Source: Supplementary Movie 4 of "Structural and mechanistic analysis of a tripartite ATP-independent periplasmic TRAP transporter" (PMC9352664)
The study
The authors examine HiSiaPQM, a sialic acid transporter of the bacterium Haemophilus influenzae, made of a soluble substrate-binding protein (P-domain, HiSiaP) and a membrane part (HiSiaQM). They study its structure and how its parts interact.

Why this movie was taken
It compares raw single-molecule data with the tracks computed from them. There are no cells: purified wild-type HiSiaQM sits in an artificial DOPC lipid bilayer on glass. Wild-type P-domain carrying the dye AF-647, pre-incubated with 10 mM sialic acid, is added at about 100 pM and imaged by TIRF microscopy, which excites only a thin layer at the glass. White spots are AF-647 signal; HiSiaQM is unlabelled. Left: raw data. Middle: single-molecule tracks over time from the Trackmate algorithm. Right ("Composition"): overlay of the two. Exposure was 10 ms per frame; no clock is printed and the movie's frame interval is not stated. Scale bar probably 3 µm, as in the matching figure.

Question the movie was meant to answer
Where, for how long and with what motion do P-domain signals appear at the bilayer, and how do the computed tracks compare with the raw spots?

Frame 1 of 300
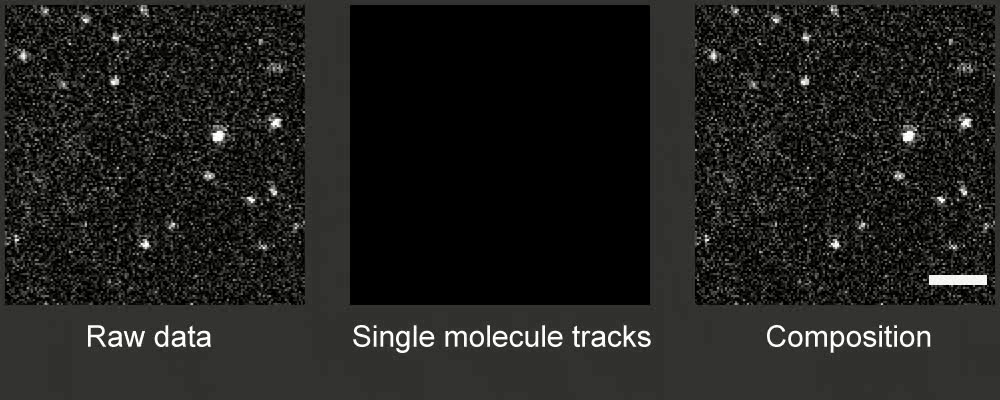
HiSiaP and HiSiaQM are two parts of a sialic acid importer. In *Haemophilus influenzae*, the soluble P-domain captures sialic acid in the periplasm, closing around it like a flytrap, and delivers it to HiSiaQM in the inner membrane. Other work on this transporter shows that a sodium gradient, not ATP, powers uptake, through an elevator-like movement of the membrane part [PMC10774421]. Here only the meeting of the two proteins is probed: sialic acid-loaded P-domain, mostly closed at 10 mM ligand, can land on a DOPC bilayer containing unlabelled HiSiaQM, and its dwell and motion can be followed.

P-domain is already at the surface: roughly fifteen separate AF-647 spots lie scattered across a field about 15 µm wide, if the bar is 3 µm. A free protein this size should move one to two micrometres during a 10 ms exposure and blur into background, so compact spots suggest molecules held at or near the bilayer. One frame cannot tell what holds each of them, but in the study's companion recording a bilayer without HiSiaQM is nearly empty, so most are probably held through HiSiaQM. Brightness varies; the brightest spot may contain several dyes or clustered proteins, while faint ones may have been present for only part of the exposure. The track panel is empty, so no residence or mobility can be read yet.

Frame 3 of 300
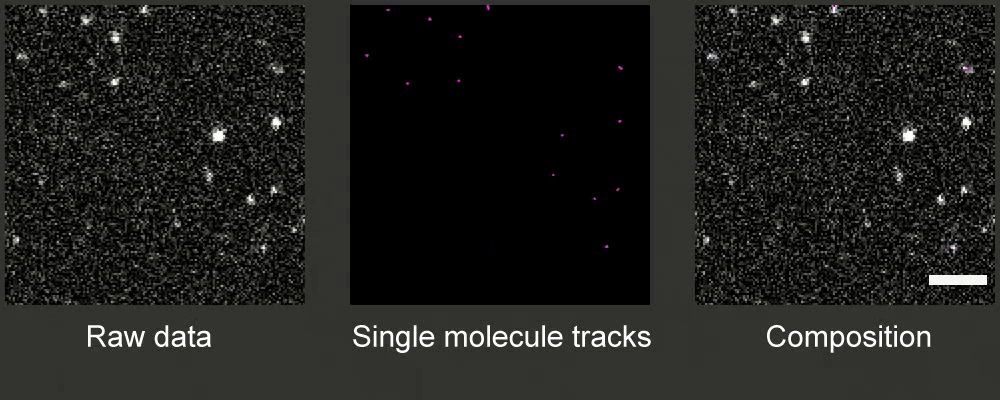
Most P-domain molecules stay held at the surface over these three frames. Nearly all the AF-647 spots persist in place, and their first tracks are little more than points, with steps of about 0.2 µm or less. That supports the idea of bound rather than free protein. If frames follow each other at about the 10 ms exposure, such small steps fit slow or immobile anchoring, perhaps on HiSiaQM whose diffusion is hindered by the glass, but direct sticking to lipid defects or glass would look the same.

One P-domain signal low in the field weakens, then vanishes, and its track ends. The molecule may have dissociated, or its dye may have bleached or blinked; one disappearance cannot decide. A fainter neighbour also loses its track, yet a weak signal remains slightly displaced, so a track's end need not mean departure. Faint signals at the side edges have no track, so the tracks undercount the surface-held protein.

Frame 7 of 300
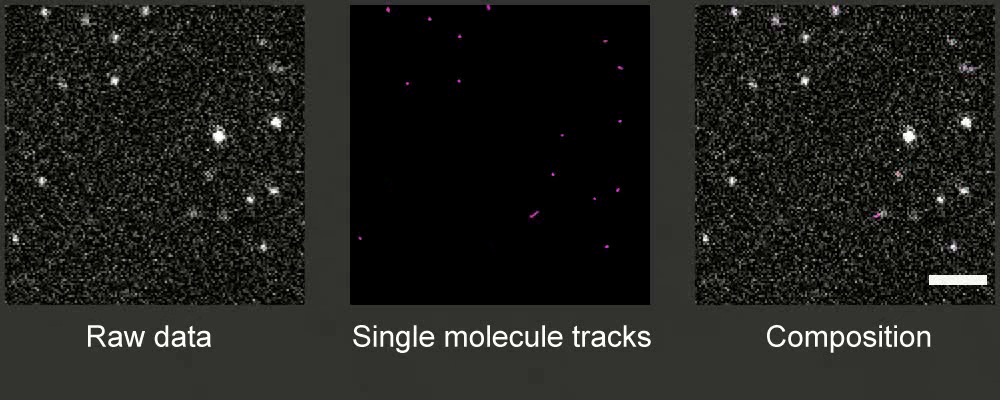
The bilayer now seems to hold P-domain in two motional states. Most molecules remain point-like tracks, but a faint one in the lower middle of the field draws out a short line, moving roughly 0.4 µm, mostly in the last step. At about 10 ms per frame that would suit a protein gliding in fluid lipid, probably P-domain riding on a mobile HiSiaQM or on lipid itself. One step is too few for a diffusion coefficient, and a second faint, untracked signal about 1.5 µm away could be another arrival.

P-domain also comes and goes. A tracked signal near the upper left edge is lost by the next frame. At a site below it, a weak signal is tracked briefly, fades, then returns brighter at the same place without a track. At 100 pM, a second molecule landing there so soon is unlikely. Dye blinking or quick rebinding is likelier, so track length can understate residence.

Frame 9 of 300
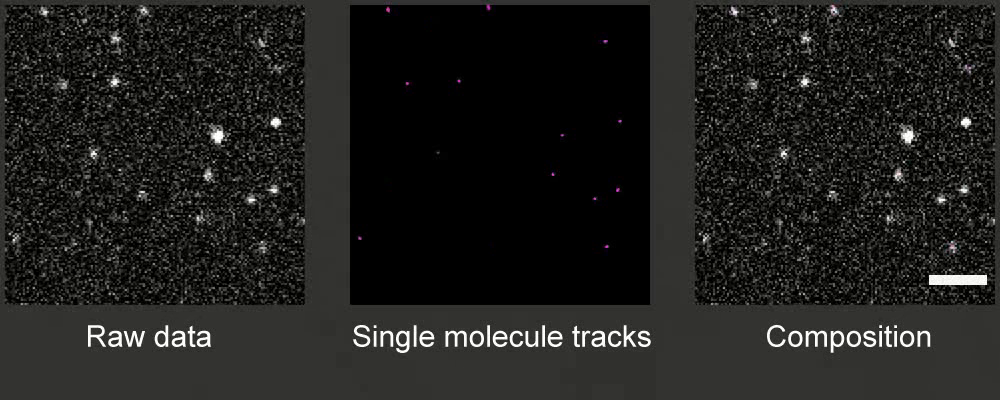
A P-domain molecule probably landed on the bilayer near the middle of the left half of the field. Nothing was there before; the signal first appears as a faint smear, then as a compact spot in the same place, and gets its first point-like track. That sequence fits a protein captured partway through one exposure and then held, though whether by HiSiaQM or by a bilayer defect remains unknown.

Other signals are brief. The spot on the left that had returned untracked weakens over one frame and is gone in the next, through release or dye loss. Another in the upper left vanishes for a single frame and returns at the same site without its track, which favours blinking, or possibly quick rebinding, over a new molecule.

The mobile track has ended. A faint untracked signal persists about 0.3–0.4 µm away and may be the same molecule, so my two motional states still rest on one short track. Most other tracked molecules stay put.

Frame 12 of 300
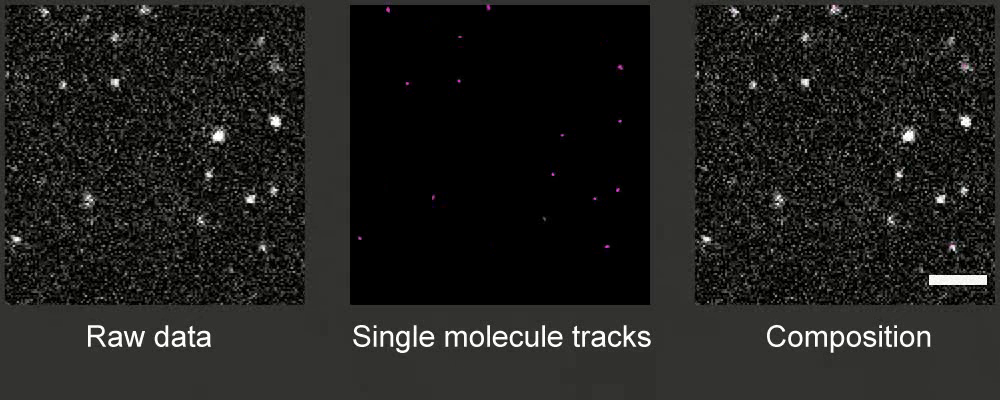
P-domain turns over quickly at some sites while staying put at others. The molecule I described as landed and held was not held for long: its signal and track are gone one frame later, so it stayed only about two frames. Such a visit, roughly 20 ms if frames follow each other at the exposure time, would suit a weak, passing encounter with HiSiaQM or lipid, although dye loss could also cut it short.

On the left, the site that had faded by frame 9 shows signal again at frames 10 and 11, is tracked for one frame and is almost lost in the next. Return to the same place favours blinking or rebinding over a new site. A second molecule probably does land about 2.6 µm away at frame 11, then brightens, broadens and gains a point-like track. The breadth could mean motion during exposure.

Near the upper left, the repeatedly vanishing signal drops out again, returns at the same site and gets a new track. This strengthens the case for blinking or rebinding. The faint candidate for the mobile molecule is also still there: it stays within about 0.1 µm from frame 9 and gains its own point-like track by frame 12. If it is the molecule that moved at frame 7, it has stopped; most persistent molecules remain immobile.

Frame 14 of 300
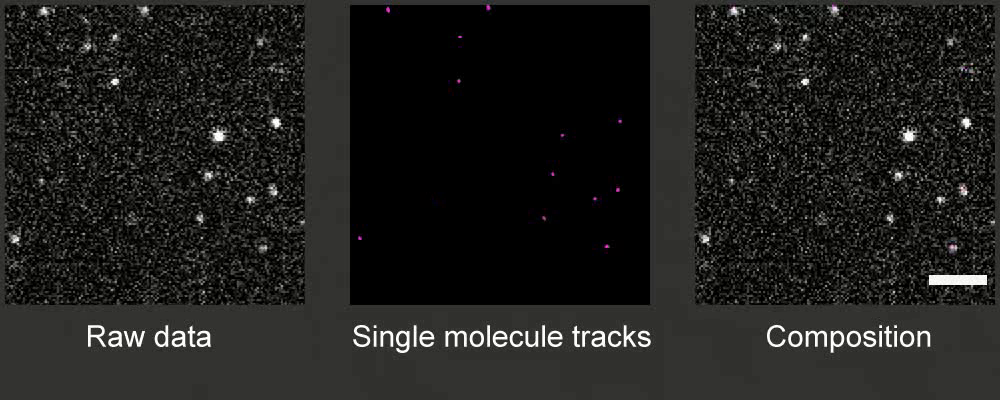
Three P-domain signals leave the tracked population, while the rest stay anchored: tracks fall from fifteen to twelve. The broad signal I described as newly landed on the left weakens sharply, then is gone, so it lasted only a few frames. A dim intermediate frame fits a protein leaving, or its dye going dark, partway through an exposure. One tracked molecule in the upper left and another near the upper right edge also fade and disappear. Three losses in two frames could be clustered by chance, and release cannot be separated from bleaching or blinking.

A faint, untracked signal then appears about 2.4 µm from the lost upper-left molecule. That is too far for one step of ordinary membrane diffusion at about 10 ms, so it is probably a new arrival, though a hop through solution is possible. Another weak signal on the left persists at one site, again untracked, so the tracks miss dim surface-held protein.

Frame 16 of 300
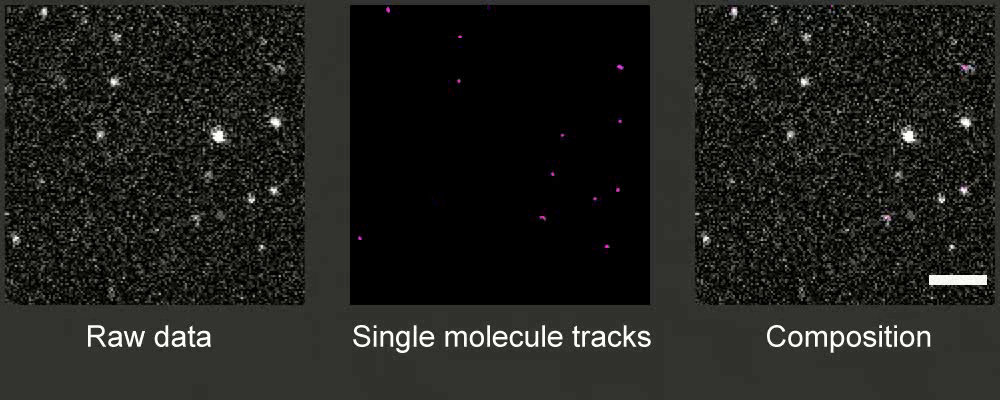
P-domain keeps exchanging at the surface, with losses and arrivals nearly balanced: tracks rise from twelve to fourteen, then return to about twelve. At the top edge, a tracked molecule weakens and disappears, by release or dye loss. Near the upper right, a signal is tracked for only one frame before fading, another visit or detection too brief to give a reliable residence time.

The loss I described near the upper right edge was probably only temporary: a faint signal and a track return at about the same site, favouring blinking, missed detection or quick rebinding over lasting departure.

In the middle of the left half, a P-domain probably lands, as a weak signal becomes a clearer, still untracked spot in place. Another molecule, in the lower middle, dims and shifts about 0.2 µm, drawing out its track. That could be slow lateral motion of an anchored complex, but with so few photons localization error could account for much of it.

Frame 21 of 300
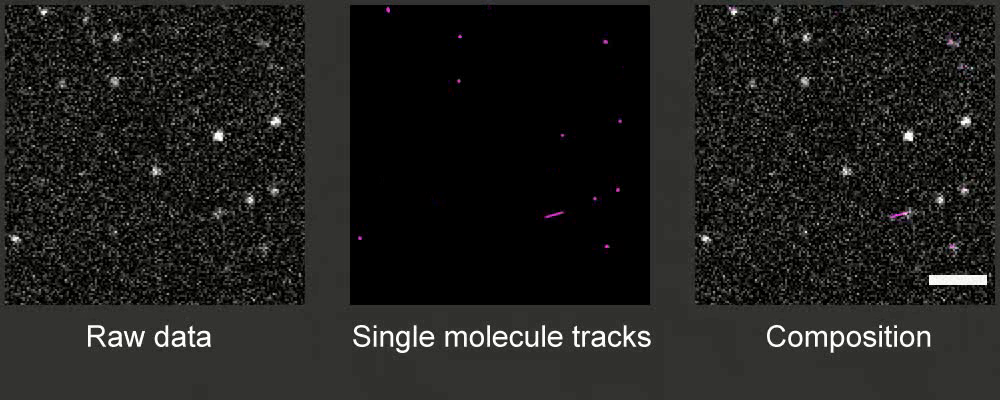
P-domain exchange continues around a stable anchored group: nine tracked molecules hold their places throughout, while dimmer visits turn over. The molecule I described as landing in the left half is tracked only briefly as it fades, then is gone. A tracked molecule near the centre also disappears. In the newest frame a compact, untracked spot appears between them at a previously empty place, probably a fresh landing.

The lower-middle molecule jitters within about 0.2 µm, then loses its track. A faint signal returns near that site, and a new track suddenly joins it to a spot about 1 µm away. If frames are 10 ms apart, one such step is improbably large for a protein in a DOPC bilayer. A weak signal already lay near the end point at frame 16, so the algorithm may have linked two molecules; a hop through solution is possible. This line is therefore poor evidence for a mobile P-domain–HiSiaQM complex.

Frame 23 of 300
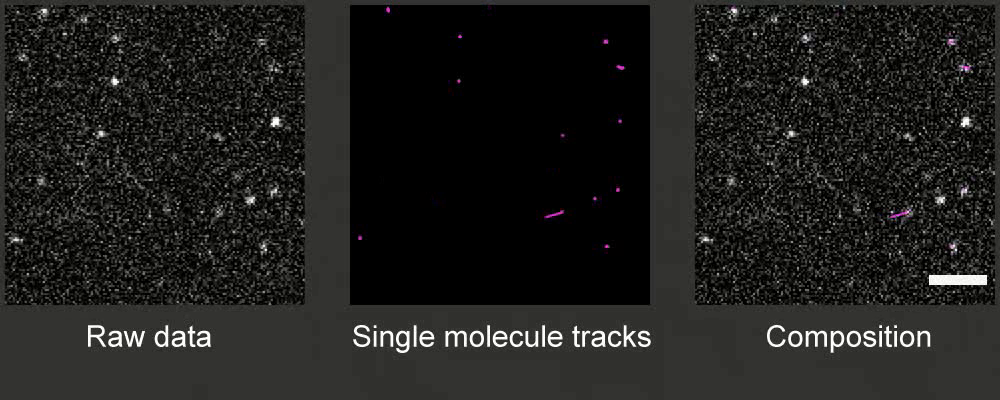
Two anchored P-domain signals flicker rather than leave for good. The bright one right of centre disappears completely at frame 22, then returns faintly at the same site with its track, while the one near the lower left edge almost vanishes, loses its track and recovers both. At 100 pM, replacement at both sites within a frame is unlikely, so AF-647 blinking is the simplest reading, although quick rebinding is possible. The bright signal's all-or-none loss also fits one dye better than a cluster.

The untracked spot I called a fresh landing lasts a single frame. By frame 23 another spot appears about 3.5 µm away, too far for ordinary membrane diffusion, so it is probably a separate molecule. It sits within about 0.05 µm of where the left-half molecule was held until about frame 18, so P-domain has returned to a used site, through rebinding or a dye waking up. Near the upper right edge, a broadened signal gains a track of about 0.4 µm, perhaps a mobile P-domain, but it is dim enough for localization error to matter.

The long lower-middle track gains no extension; signal stays near its right end, supporting a mislinked step.

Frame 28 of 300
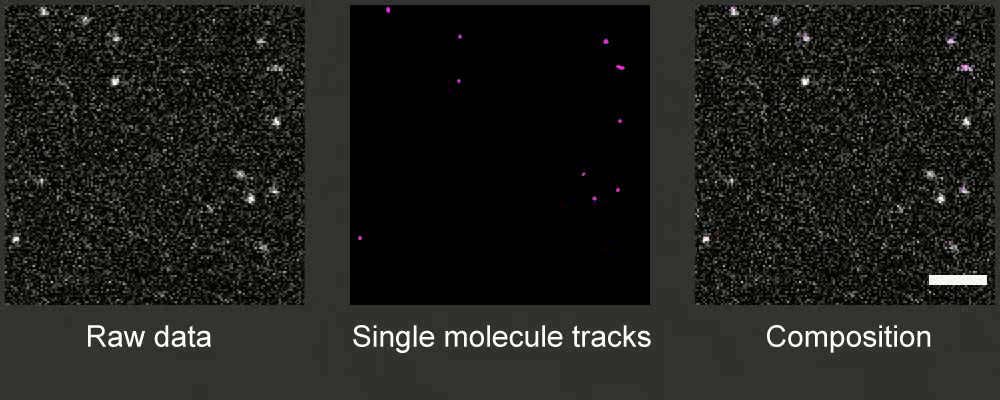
P-domain visits are now spread over different lengths around ten molecules that remain tracked. One lands beside an anchored molecule in the upper left, gains a track, then is gone after two frames, about 20 ms at the exposure time. The molecule seen in the left half at frame 23 is held in place until frame 27 and then vanishes, about five frames. A third lands right of centre at frame 24, brightens and is still held. The brightest molecule of the early frames, dark at frame 22, regains at most about half its light at frame 24 and is gone by 26. It overlaps in time with the new arrival about 2 µm away, so this is exchange rather than movement. Release or dye loss could end any of these visits.

The lower-middle track does grow after all, extending and doubling back by roughly 0.3–0.4 µm. This favours a locally mobile P-domain, on HiSiaQM or lipid, without validating the earlier 1 µm link. The track ends by frame 28, but a faint signal remains about 0.5 µm away; near the lower right edge, weak signal also outlasts its track.

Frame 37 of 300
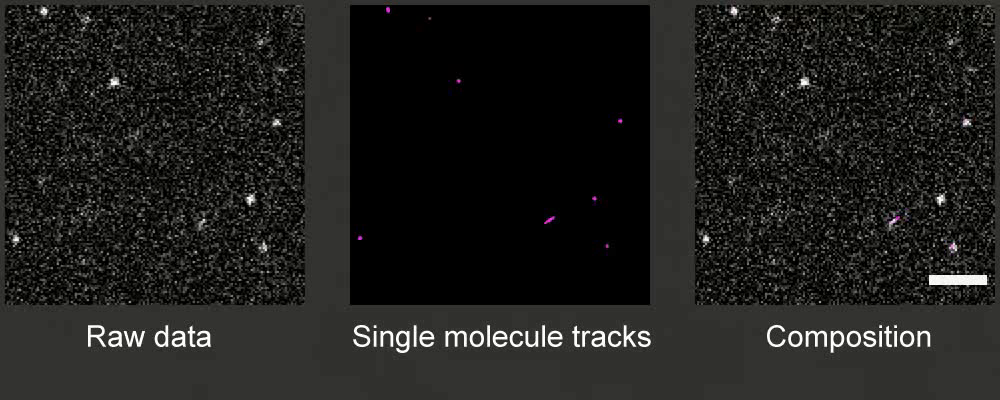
A mobile P-domain can apparently stay at the bilayer for many frames. The faint signal left near the lower-middle site after its track ended persists, drifting and broadening within roughly 0.5–0.7 µm, until a new track picks it up by frame 35 and draws about 0.5 µm by frame 37. If this is one molecule, it has stayed bound for about ten frames, and the algorithm cut its visit into pieces. The modest wandering fits a protein moving in lipid, probably on HiSiaQM, though it could be on lipid alone.

Around it, a stable core of five molecules stays put. The P-domain that landed right of centre at frame 24 is gone by frame 31, a visit of about six frames. The signal nearest the lower right edge is lost by frame 29, and an upper-left molecule disappears after frame 35; release or dye loss could explain each. The untracked lower-right signal regains brightness and a track, while one in the upper right loses, regains and loses its track with weak signal remaining, favouring blinking or missed detection.

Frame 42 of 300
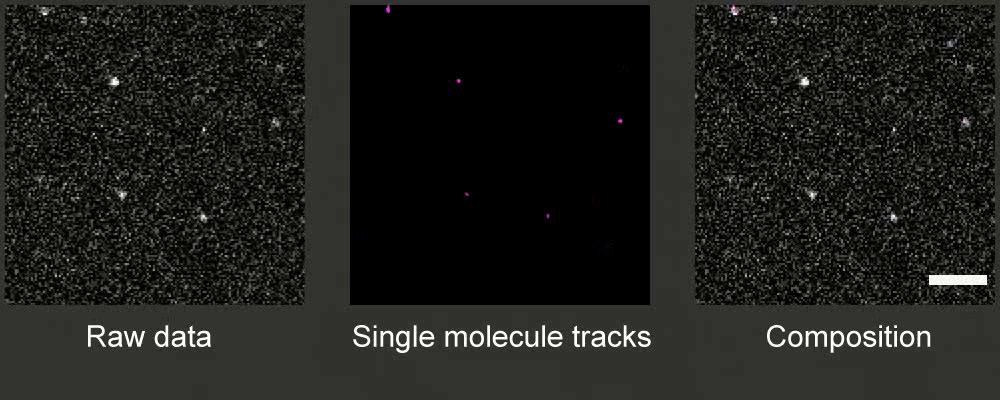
The wandering P-domain in the lower middle probably slows or is trapped. Its broad signal loses its track at frame 39, then sharpens at frame 40 about 0.3 µm from where it was at frame 37, and stays within roughly 0.15 µm while a new point-like track picks it up. The carrier, perhaps HiSiaQM, may be pinned by the glass or a bilayer defect, although a new molecule replacing the old one nearby would look similar.

A second P-domain lands in the lower left half: faint at frame 40, brighter at 41, tracked only at 42, so tracking starts late and shortens the measured visit.

My stable core of five falls to three. The bright molecule in the lower right and the one near the lower left edge both vanish between frames 41 and 42; another lower-right molecule fades after frame 38. The bright one's abrupt loss suits bleaching or blinking, but release remains possible. Near the upper right edge, two dim signals outlast their intermittent tracks.

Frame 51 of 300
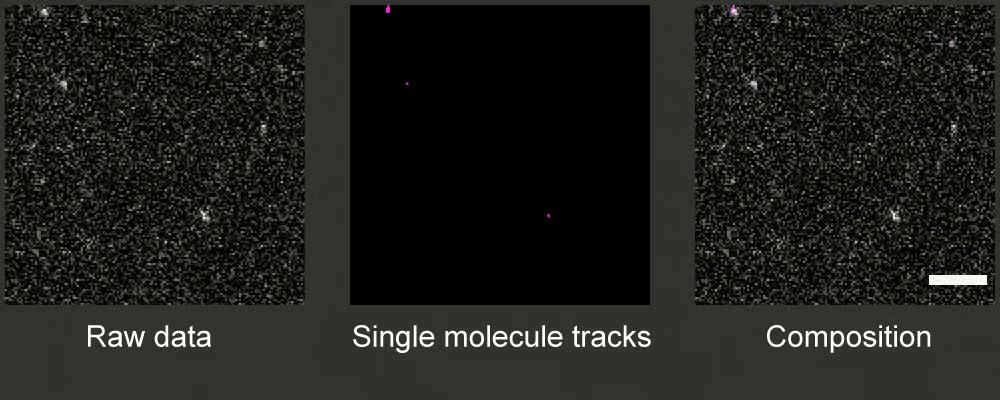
P-domain keeps leaving the tracked population faster than it is replaced, and only the molecule at the top left edge remains of the stable core. The bright upper-left molecule is gone by frame 45, and the one at the right edge dims by frame 49, then loses its track. A weak signal sits about 0.7 µm away at frame 51, perhaps that protein set loose in the bilayer, or another arrival. Since long-held molecules are also lost, bleaching probably contributes, but release could too.

The lower-middle P-domain blurs and loses its track by frame 45, yet is sharp again at frame 47, within roughly 0.1 µm of its old position. This strengthens the case for a trapped carrier or fixed docking site, though quick rebinding is possible.

The lower-left visitor fades and is gone by frame 47, after five or six frames. By then P-domain is back in the upper left, some 2.7 µm from the lost bright molecule, at the very place where one was lost at frame 14. About thirty weak or dark frames separate the two, so a site that captures P-domain again and a dye that blinks for long are both possible. Farther down the left side, two dim signals about 1.1 µm apart are tracked for only one frame, at 44.

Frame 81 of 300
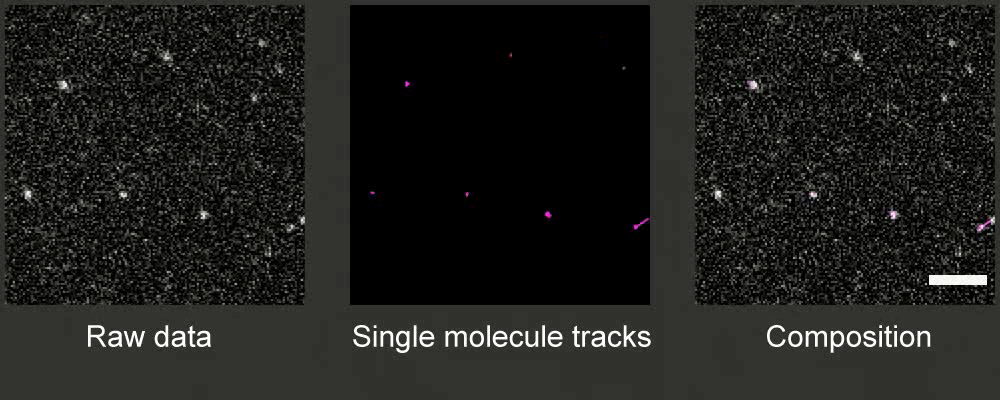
P-domain arrivals outpace losses only late in this interval: tracks hover between two and five until frame 75, then reach seven by frame 81, so the decline I described has paused. Dark molecules can be replaced by fresh, unbleached P-domain from solution, though with so few molecules chance swings matter. One visitor is held near the bottom edge around frames 69–71. By frame 76 another sits in the left half, over 4 µm away, and keeps its place through frame 81. It occupies the same spot as the lower-left visitor of frames 41–45, probably a second docking at one site. A bright molecule stays at the left edge for about four frames, from 76 to 79, and two more then appear near the left and top edges.

The lower-middle P-domain keeps within about 0.2 µm, further support for a pinned carrier or fixed site, although it is nearly dark at frame 60. The upper-left one dims at frame 56 but is back at the same place by 57, through blinking or rebinding. The top-edge molecule, last of the stable core, is gone by frame 66.

Near the lower right edge, a track of about 0.8 µm joins two spots visible together by frame 81, so it is probably a mislink between molecules.

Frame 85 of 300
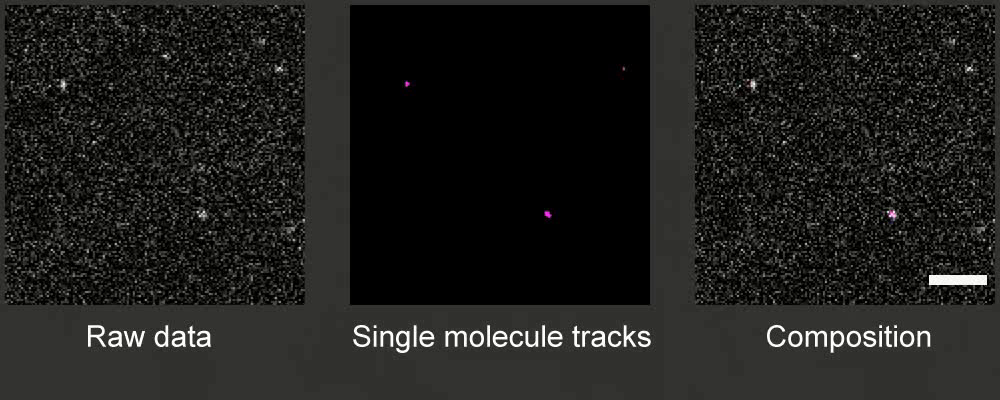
P-domain again leaves the tracked population faster than it is replaced, with tracks falling from seven to three, so the recovery I described was probably a chance swing among few molecules. The molecules near the left edge and in the left half both dim at frame 82 and are gone by 83. They are about 5 µm apart, and the lower-middle P-domain stays bright at frame 82, so coincidence is likelier than a field-wide drop in excitation or focus. The left-half visit lasted at least six or seven frames, ended by release or dye loss.

The upper-left and lower-middle molecules flicker but keep their places, consistent with lasting anchoring. Near the top edge, weak signal outlasts its track. Near the upper right edge, one site fades, then regains signal and track, favouring blinking or rebinding; another about 1.7 µm away is visible alongside it at frame 84, so it is a separate molecule.

The long lower-right track ends, leaving faint signal only at its inner end; such separate fates fit the mislink I suspected.

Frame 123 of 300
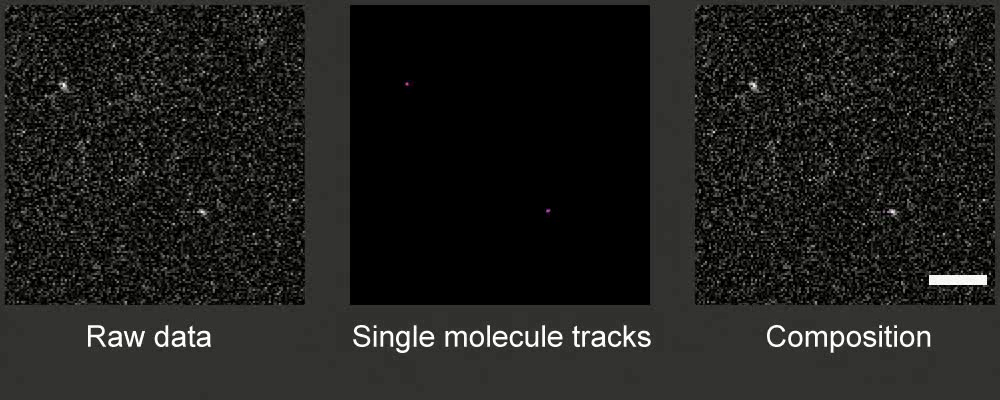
Two P-domain sites now carry most of the tracked signal, while other visits stay brief. The upper-left molecule, untracked and dim at frame 91, is bright at 98–110, lost at 117 and back by 118, always at about the same place. The lower-middle one stays within about 0.2 µm but fades at 118–119, and its accumulated track is replaced by a small fresh one, so at least one dim spell has split its residence.

These sites stay active for more than 70 frames, roughly 0.7 s or longer if frames are 10 ms apart. If each holds one molecule, AF-647 can outlast the few-frame visits, so release probably ends some of those. Repeated rebinding at a HiSiaQM or defect site would weaken that argument.

A short burst of visits lifts the tracks to six at frame 109. The brightest P-domain of the burst is held for about five frames, 106–110, some 4 µm from the upper-left site, at the place where another stayed for two frames at 24–25. Another is tracked near the right edge for only two frames, 108–109. Tracks near the top and upper right edges vanish by 98, and weak lower-right signal again outlasts its track.

